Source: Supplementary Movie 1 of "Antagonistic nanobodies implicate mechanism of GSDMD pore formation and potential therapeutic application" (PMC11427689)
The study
GSDMD is a pore-forming protein cut by caspase-1 when an inflammasome is activated. The authors raised nanobodies against human GSDMD and use them to study its pore formation in living human cells.

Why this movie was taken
It follows GSDMD in cells carrying a control nanobody (VHH NP-1, against an influenza protein) that does not target GSDMD. The cells are PMA-differentiated THP-1 human macrophage-like cells, stimulated with MxiH, a bacterial needle protein delivered into the cytosol to activate the NLRC4 inflammasome. Green: GSDMD with mNeonGreen inserted before the caspase-1 cleavage site, so both uncut GSDMD and its N-terminal fragment are green. Red: CellMask Orange, a plasma membrane stain applied before stimulation. Panels, left to right: green, red, merge. Live confocal microscopy, one frame every 3 min; the clock (h:min) gives time after treatment, from 00:15 to 01:27. Scale bar 5 µm.

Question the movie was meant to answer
How do the amount and location of the GSDMD signal, relative to the membrane stain, and the cell's shape behave over time after the stimulus?

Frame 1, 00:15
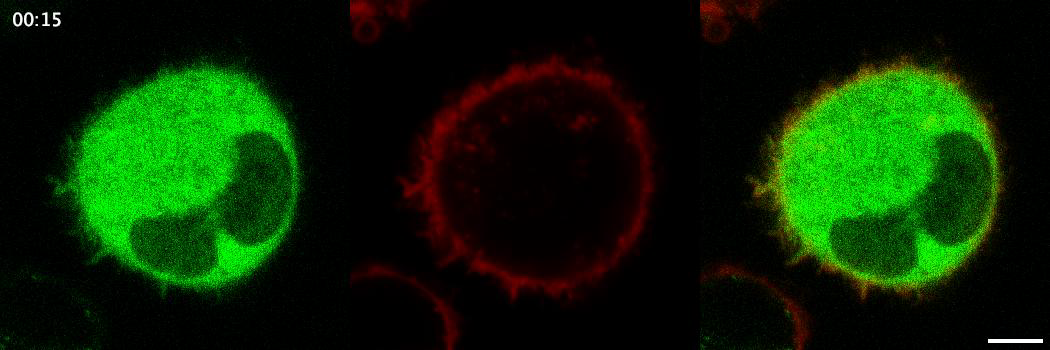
This macrophage holds a large reserve of gasdermin D in its cytosol, still apparently in the resting state. In the full-length protein, the C-terminal domain masks the pore-forming N-terminal domain. Known from other work, cytosolic MxiH is sensed by NAIP, which assembles NLRC4 and activates caspase-1; caspase-1 then cuts the linker, and the freed N-terminal fragments bind acidic lipids of the inner plasma membrane leaflet and oligomerise into pores. These pass ions, water and small proteins such as IL-1β, and can lead to lysis. Because mNeonGreen stays on the N-terminal side of the cut, cleavage itself is invisible here; relocation to the membrane or loss from the cell is the readout. The control nanobody should leave this pathway free to run.

At 15 min, GSDMD-mNeonGreen fills the cytoplasm diffusely and is much weaker in the two nuclear profiles, probably lobes of one nucleus, with no enriched rim along the CellMask-stained membrane. That membrane is continuous and carries fine ruffles and filopodia-like projections, so the cortex looks intact; the few internal CellMask spots are probably endocytosed membrane. Upstream inflammasome signalling may already have begun, but no pore formation is evident. The neighbouring cell contains little GSDMD signal, from either low expression or earlier loss.

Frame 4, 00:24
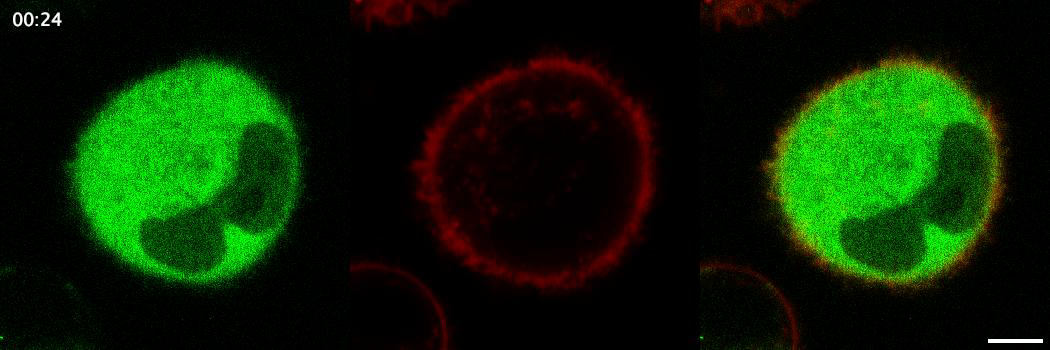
The macrophage still keeps its gasdermin D in the cytosol, so nine minutes on there is no sign of large-scale pore assembly. GSDMD-mNeonGreen stays diffuse and about as abundant as before, with no rim building up along the CellMask-stained membrane and a sharp drop at the nuclear boundary. The cell keeps its size and rounded outline, which argues against major swelling or leakage. Caspase-1 could already be cutting a small fraction of GSDMD, but a few membrane-bound fragments would be hidden by the cytosolic pool.

The cell surface is more active: the longer projections on one flank are gone by 18 min, leaving a short, ruffled fringe. This is probably ordinary actin-driven retraction or a slight focus change, and not specific to pyroptosis. The two nuclear profiles are now joined by a bridge, which supports one lobed nucleus, seen in a slightly different plane or after the nucleus shifted. CellMask spots persist inside, consistent with continuing endocytic traffic.

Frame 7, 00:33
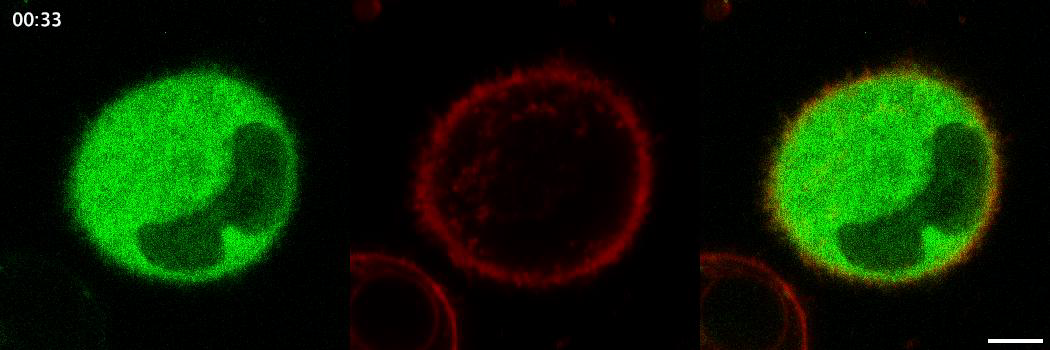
The macrophage still holds its gasdermin D as a soluble cytosolic pool, so 33 min after the stimulus it shows no detectable commitment to pore formation. GSDMD-mNeonGreen remains diffuse and excluded from the nucleus, with no rim along the CellMask-stained membrane. Its signal is at most slightly weaker, which bleaching or a small focus change could explain. The cell neither swells nor blebs, and its short projections keep extending and retracting, so the cortex is still active. Caspase-1 activity is probably still below the level needed to release many N-terminal fragments, although low-level cleavage would be hidden. The nuclear lobes now share a broad bridge, strengthening the single-nucleus reading.

The GSDMD-poor neighbour now extends further into view and shows a curved CellMask contour inside its outer membrane. This may be nuclear envelope reached by dye through a permeabilised membrane, which would fit earlier lysis and GSDMD loss, but a membrane fold or different optical plane could look similar.

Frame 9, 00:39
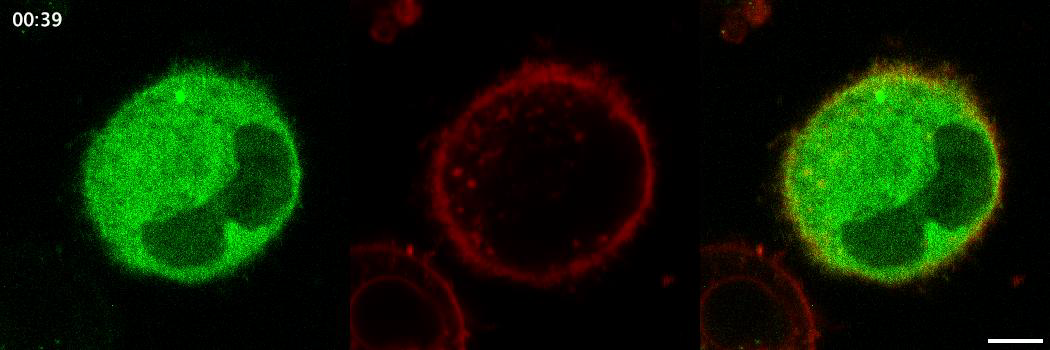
The macrophage now shows the first change in its gasdermin D, with hints of movement from cytosol to plasma membrane. At 36 min GSDMD-mNeonGreen was still essentially diffuse. By 39 min it traces a thin rim on the side beside the nucleus, about one and a half times brighter there than three minutes earlier, while the cytosolic pool falls by about 13%, faster than its earlier slow decline, and looks patchier. Caspase-1 has probably begun to free N-terminal fragments that bind the inner leaflet. The rim is no brighter than the bulk cytosol and is not clear elsewhere, so cytosol squeezed between nucleus and a smoother membrane could contribute; pores themselves are not resolved.

One compact GSDMD focus, roughly 1 µm wide, has appeared just beneath the membrane without an obvious CellMask counterpart. It may be an inflammasome speck, where active caspase-1 concentrates and could recruit GSDMD, but without an ASC or caspase-1 marker an aggregate or vesicle remains possible.

The cell is slightly smaller, not swollen, which should concentrate its cytosol and not dim it. Its nucleus still excludes most GSDMD, so gross lysis has not occurred. The neighbour's inner contour is now rounder, favouring stained nuclear envelope.

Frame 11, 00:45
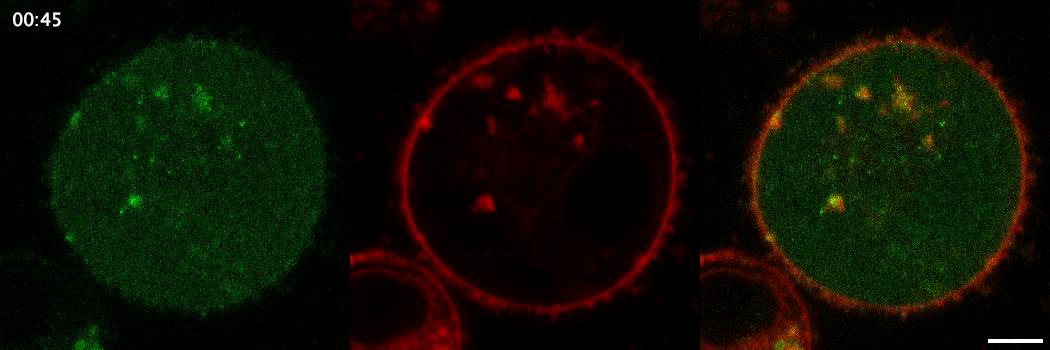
The macrophage has gone through the lytic phase of pyroptosis: volume control failed first, then soluble gasdermin D began to escape. By 42 min the cell had swollen from about 19 to 22 µm and rounded, with rounder nuclear lobes that still excluded GSDMD. If it is near-spherical, dilution alone could explain the dimming at that point, so pores had probably let in ions and water before much protein left. By 45 min it is about 24 µm across and the weak, nearly even signal has almost no nuclear shadow. Swelling dilutes GSDMD about twofold, but its concentration is down four- to fivefold, so roughly half has leaked. In other work GSDMD pores alone release large proteins poorly and NINJ1-driven rupture follows (PMC12547243), although the CellMask contour here looks continuous.

At 42 min particles carrying CellMask and GSDMD surround the cell, mostly gone by 45. They are probably shed membrane vesicles, as pyroptotic cells release in other work (PMC11913443), but they could come from the neighbour, where a GSDMD-bearing, CellMask-rich patch appears at the same time.

The rim did not strengthen, so few GSDMD molecules may suffice. Internal CellMask membranes clustered by 42 min, and several carry GSDMD by 45, possibly N-terminal fragments on endosomes or internalised plasma membrane. The 39-min focus did not persist at its former size, weakening the speck reading.

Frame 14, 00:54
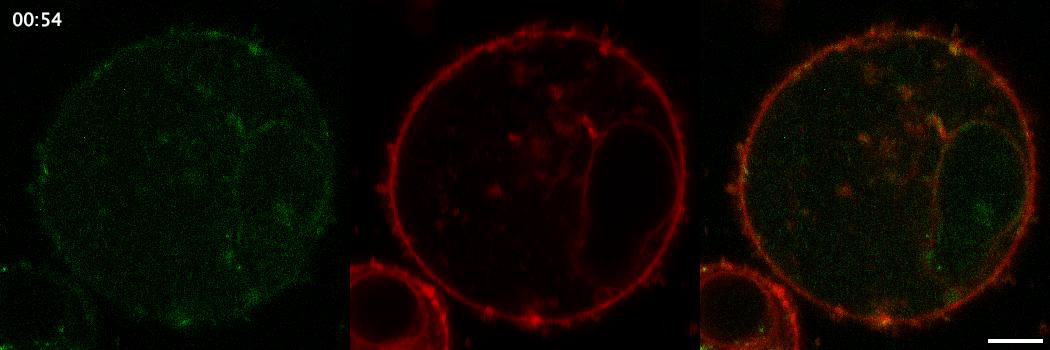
The macrophage is now a leaky, emptied shell: its soluble gasdermin D keeps draining in a decaying curve. The cytosolic concentration falls by roughly 45% between 45 and 48 min and about as much again by 54, to less than a tenth of the level before swelling. The cell widens only from about 24 to 26 µm, too little for dilution to explain this. This strengthens the case for leakage through breaks larger than GSDMD pores, though the CellMask contour still looks continuous at this resolution.

The GSDMD that stays is probably membrane-bound N-terminal fragment. It marks patches of the plasma membrane and, by 51 min, a faint line along the nuclear boundary. The plasma membrane signal does not rise, so these stand out because the cytosol has emptied, and CellMask spillover could supply part of its even background. GSDMD therefore does not accumulate visibly at the plasma membrane even after lysis.

CellMask progressively outlines the nuclear envelope, probably because dye now reaches internal membranes. This supports the same reading of the neighbour, as an earlier-lysed cell. The nucleus presents a larger, smoother profile, from swelling or a changed optical plane, and a weak GSDMD patch inside may be nucleolar binding. The bright endosome-like clusters have dispersed or left focus.

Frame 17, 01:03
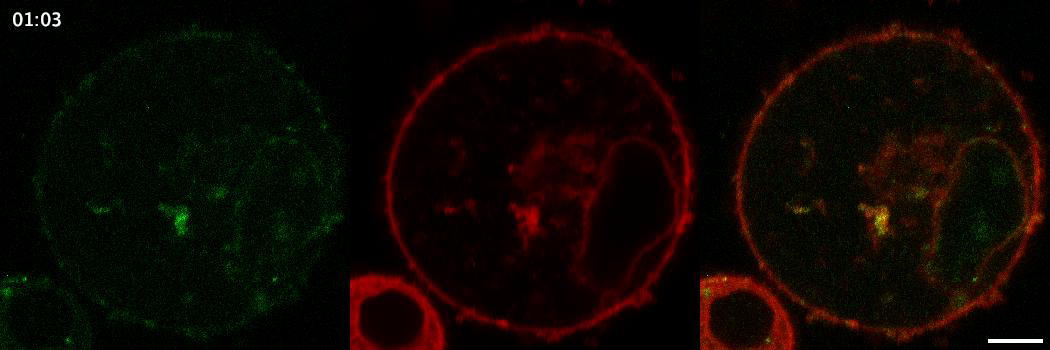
The macrophage is approaching a stable end state: it widens by less than 1 µm, to about 27 µm, and keeps a continuous CellMask contour. Swelling has nearly stopped, probably because open lesions no longer let the cell hold an osmotic gradient. Soluble GSDMD falls a little further toward background, while a faint, dotted signal persists at the plasma membrane, fitting retained membrane-bound N-terminal fragment.

Internal membranes also carry GSDMD. Where the plasma membrane was thickened at 54 min, a CellMask-positive cluster with GSDMD projects inward at 57 min; a similar body sits several micrometres deeper at 1:00 and looks branched by 1:03, with smaller fragments nearby. This may be plasma membrane with bound GSDMD detaching inward. In other work living cells clear N-terminal fragments through endosomes (PMC12501301), but in this emptied cell passive drift through the focal plane is as likely, and the frames do not prove they are one object.

CellMask now labels a hazy network beside the nucleus, probably ER or Golgi, and fills the neighbour's perinuclear cytoplasm, supporting dye entry into lysed cells. The nucleus looks narrower and wavier, from slight deflation or a changed plane.

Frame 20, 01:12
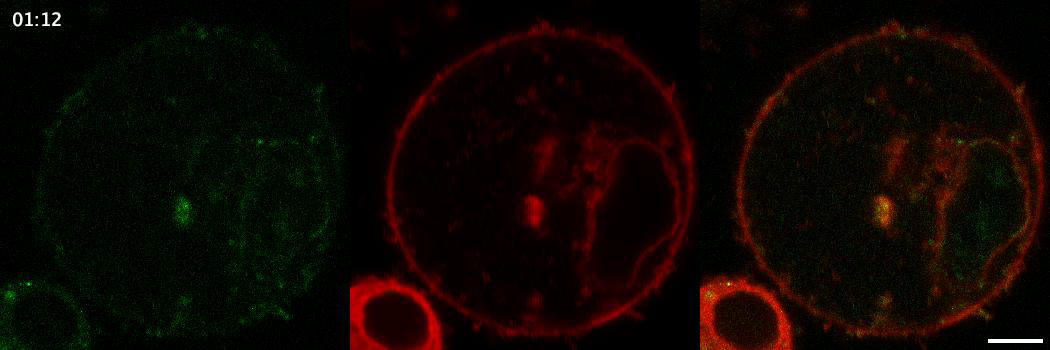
The macrophage stays in its lysed end state, with no further swelling, collapse or visible tearing: it remains about 27 µm wide inside a continuous CellMask contour. GSDMD shows no new recruitment. The cytosol is near background, and the faint dotted signal at the plasma membrane shifts from frame to frame, as expected for sparse membrane-bound N-terminal fragment close to the detection limit. Passive motion of a membrane no longer under cortical control could add to this.

The central GSDMD- and CellMask-positive cluster keeps nearly the same position. It dims at 1:09 and returns compact by 1:12, with both signals changing together, so it is probably tumbling or moving through focus. Its persistence since 1:03 now favours one membrane body, perhaps clumped endosomes, with GSDMD stably attached.

CellMask still marks the nuclear envelope and the clumpy membranes beside it, so the organelle remnants largely stay in place although soluble GSDMD has escaped. The neighbour likewise keeps a few GSDMD spots in its heavily stained cytoplasm.

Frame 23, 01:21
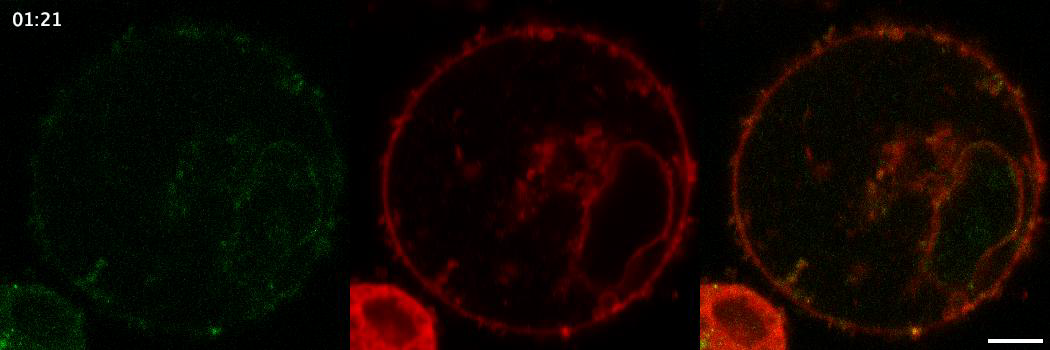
The macrophage remains a lysed shell, still about 27 µm wide, with no new swelling, collapse or GSDMD recruitment. The retained GSDMD, probably N-terminal fragment, seems to follow the membrane: its brighter patches change place between frames and often coincide with CellMask-rich folds or projections, including a short strand reaching inward from the plasma membrane near the neighbour at 1:21. Such patches may simply hold more membrane per pixel, so they need not be clustered pores. The even haze in the neighbour rises in step with its CellMask and is probably dye spillover, not GSDMD gain.

The central GSDMD-positive body touches the perinuclear membrane network at 1:15, then is lost as a compact object by 1:18; by 1:21 a granular band of membrane with weak GSDMD lies nearby. This weakens the earlier reading of a separate endosome clump, since it may be a loosely attached part of that network. It could have come apart or left focus. The neighbour's nuclear profile also becomes smaller and hazier, which favours a changed optical plane, although settling or nuclear shrinkage remains possible.

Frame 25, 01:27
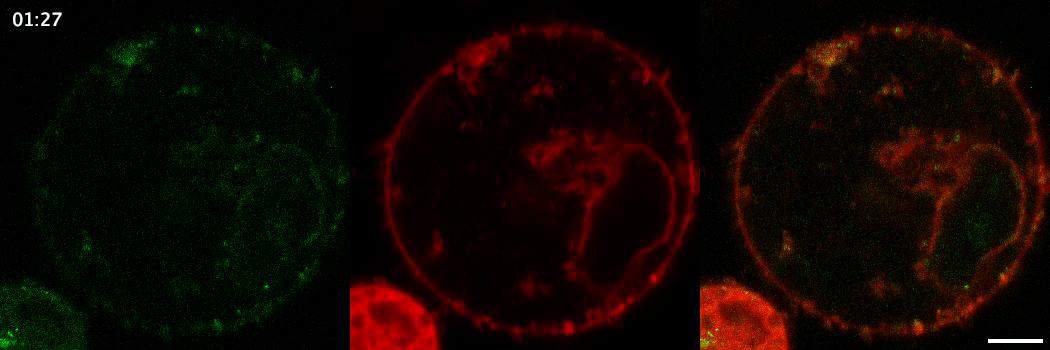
The lysed macrophage stays in its end state to the close of the movie, about 27.5 µm wide within a CellMask contour that looks continuous, with cytosolic GSDMD near background.

The one clear change is local. On the side away from the nucleus, a CellMask-thickened patch with GSDMD appears at the plasma membrane at 1:24, and by 1:27 it is broader, with a loop reaching inward. Both signals rise together, so this is probably folded membrane or drifting debris lodged there or moving into focus, carrying GSDMD already bound, and not late pore assembly. The inward strand near the neighbour is missing at 1:24, and a similar piece lies just inside the membrane at 1:27, which also fits passive motion. The granular band beside the nucleus fades, leaving a more compact network.

Overall, this cell kept its GSDMD cytosolic until about 36 min, showed a faint one-sided rim at 39, swelled by 42 and lost most soluble GSDMD by 48. GSDMD never built up strongly at the plasma membrane. The control nanobody did not prevent lysis here.

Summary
Macrophages store gasdermin D as an inactive cytosolic protein. Known from other work, MxiH activates NAIP-NLRC4 and caspase-1, which frees N-terminal fragments to form membrane pores. From 00:15 to about 00:36, this macrophage kept GSDMD-mNeonGreen diffuse and excluded from its nucleus, while its ruffled, roughly 20 µm body stayed unswollen. At 00:39 a faint GSDMD rim appeared beside the nucleus and the cytosolic pool dropped about 13%, possibly the first detectable membrane-bound fragments.

By 00:42 the cell had swollen to about 22 µm and rounded, probably because pores let in ions and water; dilution alone could explain the dimmer cytosol. Particles carrying GSDMD and CellMask briefly surrounded it, probably shed vesicles. By 00:45 it was about 24 µm across and, if spherical, had lost roughly half its GSDMD; by 00:48 about two thirds to three quarters was gone. The protein probably leaked through larger ruptures that the frames do not resolve.

Afterwards the cell remained a 26-27.5 µm shell with a continuous CellMask contour. Sparse GSDMD stayed on the plasma membrane, nuclear boundary and internal membranes, and CellMask outlined organelle remnants, as in other pyroptotic corpses that lose soluble proteins but keep organelles (PMC10611922).

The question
The movie answers clearly for cell shape and total GSDMD, but only partly for membrane location. GSDMD is abundant and cytosolic at 00:15 and 00:33, shows a weak one-sided rim at 00:39, dims during swelling at 00:42-00:45, and is near background from 00:54 to 01:27, with dotted signal along the CellMask membrane. It does not visibly accumulate at the plasma membrane; some remains on internal membranes, perhaps after internalisation. The cell rounds and widens from about 19 to 26 µm by 00:54, then creeps to 27.5. The cytosolic pool could hide earlier binding, part of the faint membrane line may be CellMask spillover, and the reporter cannot distinguish cut from uncut GSDMD. A second cell treated alike followed the same order, with a rim at 00:24 and swelling at 00:27. Without an untreated or anti-GSDMD comparison here, the movie shows only that the control nanobody did not prevent lysis.

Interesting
1. The plasma membrane covers much more apparent area after swelling. If the cell is spherical, its smooth surface rises about 1.8-fold between 00:33 and 00:54, far beyond what a bilayer can stretch, while the fuzzy fringe becomes a thin line. Unfolding ruffles probably supply the membrane; added internal membrane is possible. Moderately sure. Test with volume imaging, electron microscopy and exocytosis reporters.

2. Residual GSDMD marks internal membranes and, faintly, the nuclear boundary (00:54, 01:12, 01:27). A cluster at the plasma membrane at 00:57 precedes a similar body deep inside at 01:00. N-terminal fragments may be internalised or bind organelles. Nonspecific sticking could explain some of this, and CellMask spillover the weaker signal, though the bright bodies exceed it. Low to moderate confidence. Test with organelle markers, unstained cells and a cleavage-resistant GSDMD mutant.

3. The bent, lobed nucleus becomes one large, smooth oval by 00:54, then narrower and wavier by 01:12. Lysis may release cytoskeletal constraint and swell the nucleus, but a changed plane could look similar. Low confidence. Test with z-stacks, lamin and DNA labels, and osmotic protectants.

